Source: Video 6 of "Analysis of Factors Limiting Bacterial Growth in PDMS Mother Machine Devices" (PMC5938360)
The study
The authors grow E. coli in narrow dead-end channels moulded in PDMS (a "mother machine"), with fresh medium flowing past the open end, and compare cell size, shape and doubling time across channel widths and lengths and with liquid culture.

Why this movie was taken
It is one of two further examples from the long channels (100 µm or more). Strain AJ5 carries tagRFP-T, a red fluorescent protein filling the cytoplasm, so red marks cell bodies; it appears to be overlaid on a grey phase-contrast image. Cells grow at 28 °C in M9 medium with glucose and casamino acids. The channel walls were probably not coated with BSA, but this is not stated for this file, nor is the exact channel size. Single panel, showing only about 30 µm of one channel; the left end is probably the closed end, though it is not labelled. The printed clock runs from 0 to 714 min. Scale bar 5 µm.

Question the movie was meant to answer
How do the size, shape, orientation and position of cells in a long channel behave over about 12 h, and are they the same all along the channel and along each cell?

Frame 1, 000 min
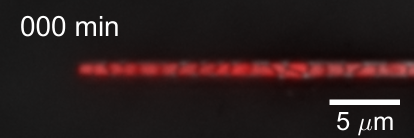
E. coli fills this dead-end channel as a single crowded file. Each rod normally lengthens by inserting new wall along its sides, then divides at mid-cell, and in a mother machine the growth of every cell pushes those between it and the open end outward. Growth must overcome the accumulated friction of the whole column against the walls, so in a channel of 100 µm or more the deep cells could be squeezed by their own growth. Glucose and amino acids reach them only by diffusion past neighbours that consume them, so they could also be short of food. The experiment asks whether size, shape and orientation differ with depth, and even between the two ends of one cell.

The file is already tightly packed: tagRFP-T cytoplasm forms bodies about 1–2 µm long, with almost no gaps from the probable closed end to the edge of view. Many contacts are oblique, and past midway two cells lie partly side by side as interlocking wedges, where the file is about 0.1 µm wider than elsewhere. Such wedging and local bulging could come from cells that have grown against a jam, or simply from dense loading; one frame cannot show which, nor whether the short cells are growing slowly. Differences in tagRFP-T brightness may reflect protein content, cell height or overlap.

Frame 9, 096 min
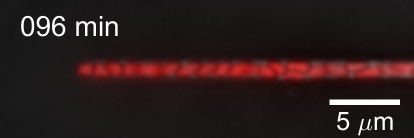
The cells are probably growing inside a jam: almost nothing moves outward, yet the file becomes fuller and wider. Over 96 min the tagRFP-T held in each micrometre of channel rises by about 15%, and the file broadens by roughly 6–7%. The end cell, still pressed against the probable closed end, lengthens from about 1.0 to 1.1 µm and gains a similar share of tagRFP-T. Growth with no room to move outward must go sideways, so the wedges are pressed harder together and some oblique contacts steepen. Only the outermost cells in view slip outward, by about 0.3–0.4 µm.

A doubling about every 480 min, if tagRFP-T tracks mass, is several-fold slower than the roughly 70 min the authors report for this strain in liquid. Friction along a long column would produce both the standstill and the swelling, and in other PDMS chambers growing E. coli is known to deform the elastic wall (PMC6173693). Scarce nutrients may add to the slowness, but would not widen the file. Maturation of tagRFP-T made earlier could account for part of the brightening.

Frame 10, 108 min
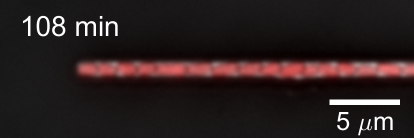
The jam gives way: within 12 min the whole file lurches outward and the squeezed cells spring longer. The same cells are recognisable in the same order. The third cell from the probable closed end moves out by about 1 µm, a bright cell that began about 12 µm from that end moves about 3.7 µm, and the interlocked pair past midway comes apart into cells lying end to end. Displacement grows steadily with distance from the closed end, as in a released spring.

The end cell lengthens from about 1.1 to 1.25 µm while its total tagRFP-T stays the same within 6%, so it changes shape rather than growing. The file as a whole stretches by about a third, narrows from roughly 0.95 to 0.86 µm, and holds about a quarter less tagRFP-T per micrometre. Stored compression was therefore being released, probably because the column slipped past wall friction or an obstruction nearer the opening cleared; a pressure change in the device could have been the trigger, but the strain was already there. The paler, higher-contrast cells fit a thinner, less crowded file better than loss of protein.

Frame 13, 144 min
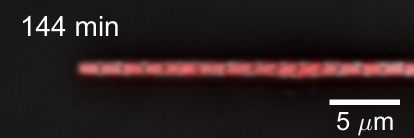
The column is still letting go of its compression, with some growth added. Nearly all the movement comes in a second, smaller slip between 120 and 132 min. By 144 min the third cell from the closed end has moved about 0.4 µm outward, the bright oblique cell beyond midway about 1.3 µm, and cells nearer the edge of view up to 1.8 µm. The end cell stays against the closed end but lengthens from about 1.25 to nearly 1.5 µm.

Graded displacement alone cannot tell growth from release, because an elastic file springs back in the same graded way. TagRFP-T helps: the end cell gains about 9% while lengthening by nearly a fifth, and tagRFP-T per micrometre falls by 5% along the file. So part of the lengthening is elastic and part is probably new growth, and no doubling time should be read from length alone. The repeated slips suggest that friction holds the column until the force behind it is large enough. No division is clear yet.

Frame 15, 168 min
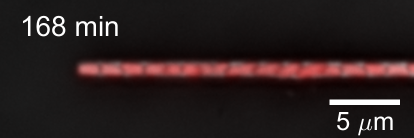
The column grips the walls again while its cells keep growing and begin to divide. Over 24 min the cells near the probable closed end do not move, and those farther out advance by only about 0.2–0.3 µm. TagRFP-T per micrometre nevertheless rises by about 6% and the file widens slightly, so new material is being packed into nearly fixed space.

A cell about 10 µm from the closed end, and less clearly the next one out, shows a new dip in tagRFP-T at its middle. Both were single smooth rods at 144 min. Because the protein fills the cytoplasm, a dip that appears in place at mid-cell fits septation. The end cell stays undivided at about 1.5 µm. Slow outward motion therefore underestimates growth: when friction blocks lengthening, mass can still accumulate by filling gaps and pressing the walls apart. Nutrients could limit the rate, but they do not explain why movement stops while tagRFP-T still rises.

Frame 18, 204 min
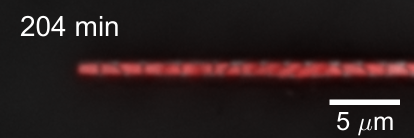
Cells divide although the column hardly moves. By 204 min the two elongated cells near midway, each one rod at 144 min, have resolved into pairs of short bodies: the dips at their middles have deepened and then held for several frames. Contacts elsewhere move by less than 0.1 µm, so the daughters stay where their mothers lay.

Growth is also showing sideways. TagRFP-T per micrometre rises by about 7% near the closed end and 9% farther out. The bright oblique cell beyond midway no longer keeps its shape: it bends, and its inner part begins to settle beneath its neighbour. This is what elongation behind a jam should do, with cells tilting and wedging because they cannot push the column outward.

The earlier stretch was thus not only passive loosening, and the pause is not starvation-like arrest. Growth is still several-fold slower than in liquid; mechanical load is the likelier brake, with limited nutrients a possible contributor.

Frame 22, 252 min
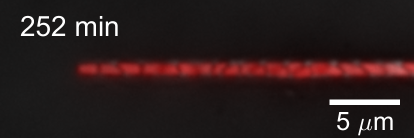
The trapped cells go on growing and are reshaped by it. Over 48 min tagRFP-T per micrometre rises by another 10–12% all along the file, a pace equivalent to one doubling in about five hours. The outer half of the visible file widens from about 0.91 to 0.94 µm, while the stretch near the closed end does not.

The bright oblique cell beyond midway has become two bodies, probably by division, and the inner one now lies partly beneath a neighbour. Another contact near midway sharpens into two cells. Instead of moving outward, many cells shift very slightly toward the closed end, by 0.1–0.2 µm. Cells nearer the unseen opening are therefore probably pushing inward as well as growing themselves.

The end cell stays about 1.5 µm long yet gains tagRFP-T, so its length alone hides its growth. The phase image darkens as the file fills; denser or taller cells could cause that as well as focus. Some brightening may be maturing tagRFP-T, but that would not tilt or widen cells.

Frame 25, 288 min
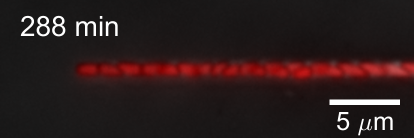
Pressure still seems to be building in a column that cannot move. Over 36 min contacts stay within about 0.1 µm, but tagRFP-T per micrometre rises by a further 7% near the closed end and 11% in the outer half. Farther out, neighbouring cells lean more steeply over one another, and the inner body from the former bright oblique cell lies more clearly side by side with its neighbour.

The end cell remains about 1.5 µm long, does not divide and holds about 10% more tagRFP-T than at 252 min. Rod-shaped growth needs space along the axis; denied it, cells can broaden, tilt or grow denser. In experiments that flattened E. coli from the side, cells kept growing and dividing in distorted shapes (PMC4471898), so distortion need not mean sickness, although jamming along the axis is a different load.

Starvation would not explain rising tagRFP-T and tighter wedging. The darker look of the end cells follows this filling and need not be focus drift: a fixed speck beside the channel stays equally sharp.

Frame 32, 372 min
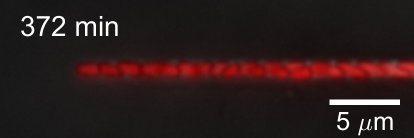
The growing jam now affects the outer part of this stretch more than the deep end. Over 84 min the outer half widens from about 0.95 to 0.99 µm and gains about 14% tagRFP-T per micrometre, whereas the stretch next to the closed end changes by only about 3%. Two cells about 16 µm from the closed end now lie plainly side by side, where a single bright oblique cell met its neighbour earlier.

The whole file shifts inward slightly, by 0.2 µm or less for most cells, as expected if the outer cells push toward the dead end. The end cell keeps its length of about 1.5 µm and does not divide; its tagRFP-T rises slowly.

The response is thus not uniform: swelling, overlap and gain all increase outward. A nutrient gradient could favour the outer cells, and those cells could also yield sideways more easily once tilted. The slowdown near the closed end is what would be expected of growth approaching a pressure limit, though pressure is not measured. The phase image becomes darkest by 348–360 min, then lightens slightly without any shape change.

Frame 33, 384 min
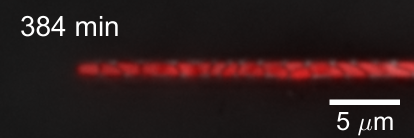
The jammed cells do not visibly change over these 12 min. The end cell keeps its length of about 1.5 µm, and the side-by-side pair beyond midway and the leaning cells outside it stay locked, with movement below about 0.1 µm. TagRFP-T per micrometre changes by only 2–3%, so this interval alone shows neither growth nor release.

The cells look paler and many boundaries crisper all along the file, and the apparent width increases everywhere by about 0.03–0.05 µm. A change this sudden and this uniform is more likely to be focus or illumination than swelling, which until now has built up slowly and mainly in the outer half.

The clearer view is useful: it confirms that the cells beyond midway are tilted and overlapping, not blurred together, and that they are more deformed than those next to the closed end.

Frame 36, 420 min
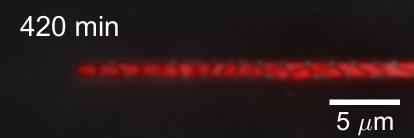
The column remains locked, and growth is now close to stopping. Over 36 min contacts move by less than about 0.1 µm and tagRFP-T per micrometre rises by only about 3%, well below the 7–11% gained over a similar time before 288 min. The swollen outer half keeps its width and the side-by-side pair beyond midway its arrangement. The end cell neither lengthens nor divides.

A slowdown that follows several hours of filling, tilting and widening fits growth being halted by the load it has built up: to elongate further, each cell would have to push the whole column against friction or stretch the PDMS wall. In other microfluidic chambers, too, E. coli colonies generate pressure against PDMS until their expansion arrests (PMC6173693). Nutrients could also have run down as packing closed the fluid paths between cells. Oxygen is less likely to be limiting, because PDMS is very permeable to gas.

The phase image darkens again by 396 min without a change of shape.

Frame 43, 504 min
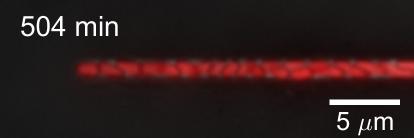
The deep cells are now nearly arrested, but under load rather than at rest. Over 84 min tagRFP-T per micrometre stays on a plateau, changing by about −4% near the closed end and +3% in the outer half. The end cell keeps its length of about 1.5 µm and does not divide.

The outer half still broadens, from about 1.03 to 1.08 µm, while the deep stretch stays near 0.9 µm. Outer cells slide farther over one another as steep diagonals, and the side-by-side pair beyond midway is pressed further apart. Some of this may be slow yielding of cells and PDMS to a force already built up, since little new material is added.

No cell empties and no gap opens, so these cells persist rather than lyse. The nearly steady tagRFP-T signal argues against appreciable loss as well as against continued fast synthesis. Growth has slowed along the whole view, while deformation remains uneven: the same jam squeezes cells differently at different depths.

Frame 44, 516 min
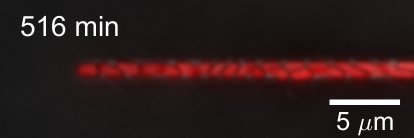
The jammed cells do not visibly change over these 12 min: the end cell keeps its length of about 1.5 µm, contacts move by no more than about 0.1 µm, and tagRFP-T per micrometre stays within about 2%. The slightly darker gap beside the end cell does not widen, so it is not a new septum.

Deformation varies strongly with position. The end cell lies along the channel, whereas farther out cells lie as overlapping diagonals or side by side, and the file there is about 1.08 µm wide against 0.92 µm near the closed end. That difference was absent at 144 min, when both parts were about 0.87 µm wide. It therefore developed while the cells were growing but could not move outward, and it is not a relic of loading. Why the deepest cells tilt less is unclear; they have the channel end to brace against and may have grown less.

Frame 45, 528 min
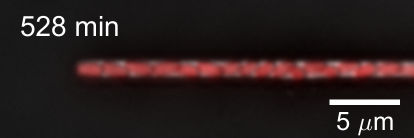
The jam breaks again, ending more than five hours in which growth had compressed the column. Within 12 min the cells move outward in order: about 0.5 µm for those 3–4 µm from the probable closed end, 1.4 µm for those about 7 µm from it, and more than 4 µm at about 16 µm. The side-by-side pair beyond midway comes apart into two cells end to end, and tilted cells start to straighten. A fixed speck beside the channel does not move, so the cells shifted relative to the device.

The outer half narrows at once from 1.08 to 0.91 µm, while the deep stretch barely narrows. The end cell lengthens from about 1.5 to 1.65 µm without gaining tagRFP-T. Compression is thus being released from the open side inward, as when a plug nearer the opening gives way. Growth cannot lengthen cells this fast, but growth had stored the strain.

The release at 108 min had the same pattern after a similar build-up, so the column seems to stick and slip. An outside pressure change may have set it off.

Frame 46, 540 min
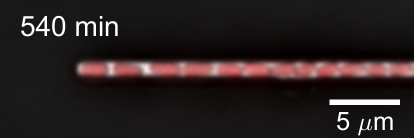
The release reaches the closed end, and the deepest cells straighten into single file with clear gaps. Between 528 and 540 min cells beyond midway slide out by more than another 4 µm, and the deep stretch now narrows too, from about 0.91 to 0.86 µm. The end cell is pulled about 0.2–0.3 µm off the end wall; it and the next three lie along the channel, each about 1.7–2.1 µm long, with the first two gaps about 0.5–0.9 µm wide.

The end cell is longer than at 516 min, but its total tagRFP-T has hardly changed, so this is mainly recovery of shape as the squeeze ends. Compared with its relaxed length of about 1.5 µm at 144 min it is nevertheless larger, with nearly a third more tagRFP-T: it did grow while jammed, though it did not divide.

Gaps mean the column was drawn or slid outward farther than the cells could re-expand. Fluid must have filled them, possibly with fresher medium. Freed of both load and crowding, these cells now have room to elongate.

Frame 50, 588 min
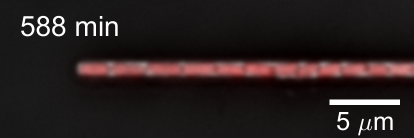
The freed cells are growing again, slowly, into the space the release opened. Over 48 min the second, third and fourth cells each lengthen by roughly 0.1–0.4 µm, the end cell creeps back toward the end wall, and the gaps between the deepest cells narrow. TagRFP-T per micrometre rises by about 3% near the closed end and 6% farther out, although the lengthening itself spreads the signal. The phase-bright fluid between the cells disappears as their poles meet.

While gaps remain, elongation need not push the column outward, so small displacements of up to about 0.2 µm do not mean arrest. Shallow dips in tagRFP-T begin to show at the middles of the second and third cells, possibly early septa, but no division is complete.

Growth that had reached a plateau before the release has thus resumed within an hour of it. Relief from compression is the simplest explanation, since it came first and along the whole file; fresher medium drawn in with the release would help too, and the movie cannot separate them.

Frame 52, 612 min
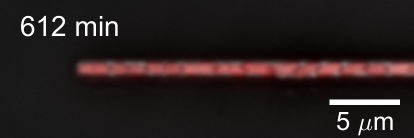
The second and third cells from the closed end are dividing. Over 24 min the dips in tagRFP-T at their middles deepen from a few per cent to about 10–14%, each at a fixed mid-cell position, so bodies of about 2 µm are becoming pairs of about 1 µm. The end cell shows only a hint of a dip.

These cells had lengthened in the preceding hour and had carried extra mass since before the release, so they are dividing after growth, which is not the reductive division of starving cells. Divisions close together in time among neighbours would fit cells that reached division size while jammed and could septate only once the load was gone; that is a guess.

The gaps have now closed and contacts farther out move by less than about 0.1 µm. With the free space used up, further elongation must again push the column or tilt the cells. The phase image darkens as the file refills, but the dips lie in tagRFP-T itself and do not depend on it.

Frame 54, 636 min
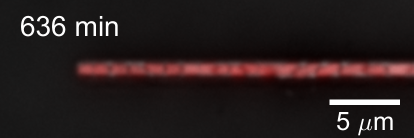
Division is spreading along the deep cells. By 636 min the second and third cells have each become two bodies of about 1 µm, their mid-cell dips in tagRFP-T having deepened to about 16–20% and held. Weaker dips now appear at the middles of the end cell, the fourth and the next two, each with little change in total length.

A septum dims cytoplasmic protein at one fixed place, and these dips progress cell by cell, the second and third first. A tilted cell farther out, just as bright, stays smooth throughout, so fading phase contrast is not simply exposing old boundaries everywhere.

TagRFP-T per micrometre rises by about 4–5% in 24 min with almost no outward movement, and some cells beyond midway begin to tilt against their neighbours. The column has probably gripped the walls again, so growth is starting to refill and compress the file as it did after 144 min.

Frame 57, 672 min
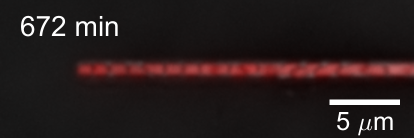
The end cell now divides too. The dip at its middle deepens from about 5 to 13% between 636 and 672 min and separates two halves of about 1 µm, with the total length near 2 µm. The fourth, fifth and sixth cells deepen at their middles over the same interval, so by now all six of the deepest cells look like pairs.

This is division after growth: the end cell, undivided for the whole previous jam, has gained about 12% tagRFP-T in these 36 min alone. The divisions came in sequence over more than an hour, and a neighbour farther out that was tilted and bright has not divided, so shared contrast change is a poor explanation.

Cells past midway tilt and overlap more, and contacts move by only about 0.1 µm while tagRFP-T per micrometre rises by 7–10%. Mass is again accumulating in a column that does not slide, the same combination seen before the last release.

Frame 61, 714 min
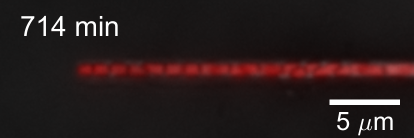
The movie ends with the deep cells growing in a column that is jamming once more. Over the last 42 min tagRFP-T per micrometre rises by about 9–14%, while contacts stay within about 0.1 µm or shift slightly inward. The end cell remains two bodies of about 1 µm with a lasting dip between them. Past midway the cells lie more obliquely, and the outer half has widened from 0.83 µm just after the release to about 0.90 µm.

Over 12 h the file went through two cycles: cells grew slowly without moving, tilted and widened the file, then sprang outward, narrower and longer, at about 108 and 528–540 min. Divisions followed within one to two hours of each release. The second jam brought growth almost to a stop, and growth resumed when it broke.

Friction and compression are therefore the likeliest limit on growth here. Limited nutrients may contribute, since food, pressure and fluid flow were not measured. Orientation and width varied along the file as products of jammed growth, not only of loading.

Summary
In a long dead-end channel, *E. coli* can lengthen only by pushing the whole column past wall friction. These deep cells went through two cycles of slow growth in a jam followed by sudden release. Until 96 min the file barely moved, yet tagRFP-T per micrometre rose by about 15% and the file widened. By 108 min it sprang outward by about a third, each cell longer and narrower, and slipped again at 120–132 min. From 144 min the column locked: cells near midway divided (about 156–204 min), tilted and overlapped, and the outer half widened from 0.87 to 1.08 µm. TagRFP-T rose steadily to about 360 min, then reached a plateau to 516 min as growth nearly stopped. At 528–540 min the jam broke, from the open side inward, leaving gaps near the closed end. Cells lengthened into them, the six deepest divided by 672 min, and the file began jamming again. Mechanical load is the likeliest limit; scarce nutrients may contribute, and neither was measured.

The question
Partly answered. Size, shape, orientation and position all changed over 12 h, and not equally along the channel. Positions were nearly fixed in the jams (204, 420 min) but jumped by up to several micrometres at 108 and 528–540 min. At 516 min outer cells were steep diagonals or side by side in a file 1.08 µm wide, while the end cell lay along the channel where it was 0.92 µm wide. After release both parts were 0.83–0.86 µm wide and the deepest cells about 1.7–2.1 µm long (540 min), then divided into bodies of about 1 µm (636–672 min). Broadening was therefore uneven and followed growth in the jam. Some cells bent or wedged, so a cell's two ends can be loaded differently, but blur prevents measuring width along single cells. Only 30 µm is shown, so cells near the opening cannot be compared.

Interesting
1. Stored compression was released twice. The end cell kept its tagRFP-T within about 6% at each step while it lengthened at once (1.1 to 1.25 µm; 1.5 to about 1.7 µm over two frames), so shape recovered without growth. I am confident of the release, less of its trigger. Test: log device pressure, film the channel opening, and coat walls to lower friction.

2. Growth almost stopped after about 360 min and resumed after the 528–540 min release, with six divisions within about two hours. Relief from load is the likeliest cause, but fresher medium may have entered the gaps. Moderate confidence. Test: release the pressure while holding medium spent, and separately renew the medium without letting cells move.

3. Between 168 and 516 min the file crept inward by about 0.1–0.4 µm while its outer half widened most, so cells nearer the opening probably pushed toward the dead end. Moderate confidence, because the shift is small and cells also tilted. Test: image the full channel with wall markers to map strain and growth.

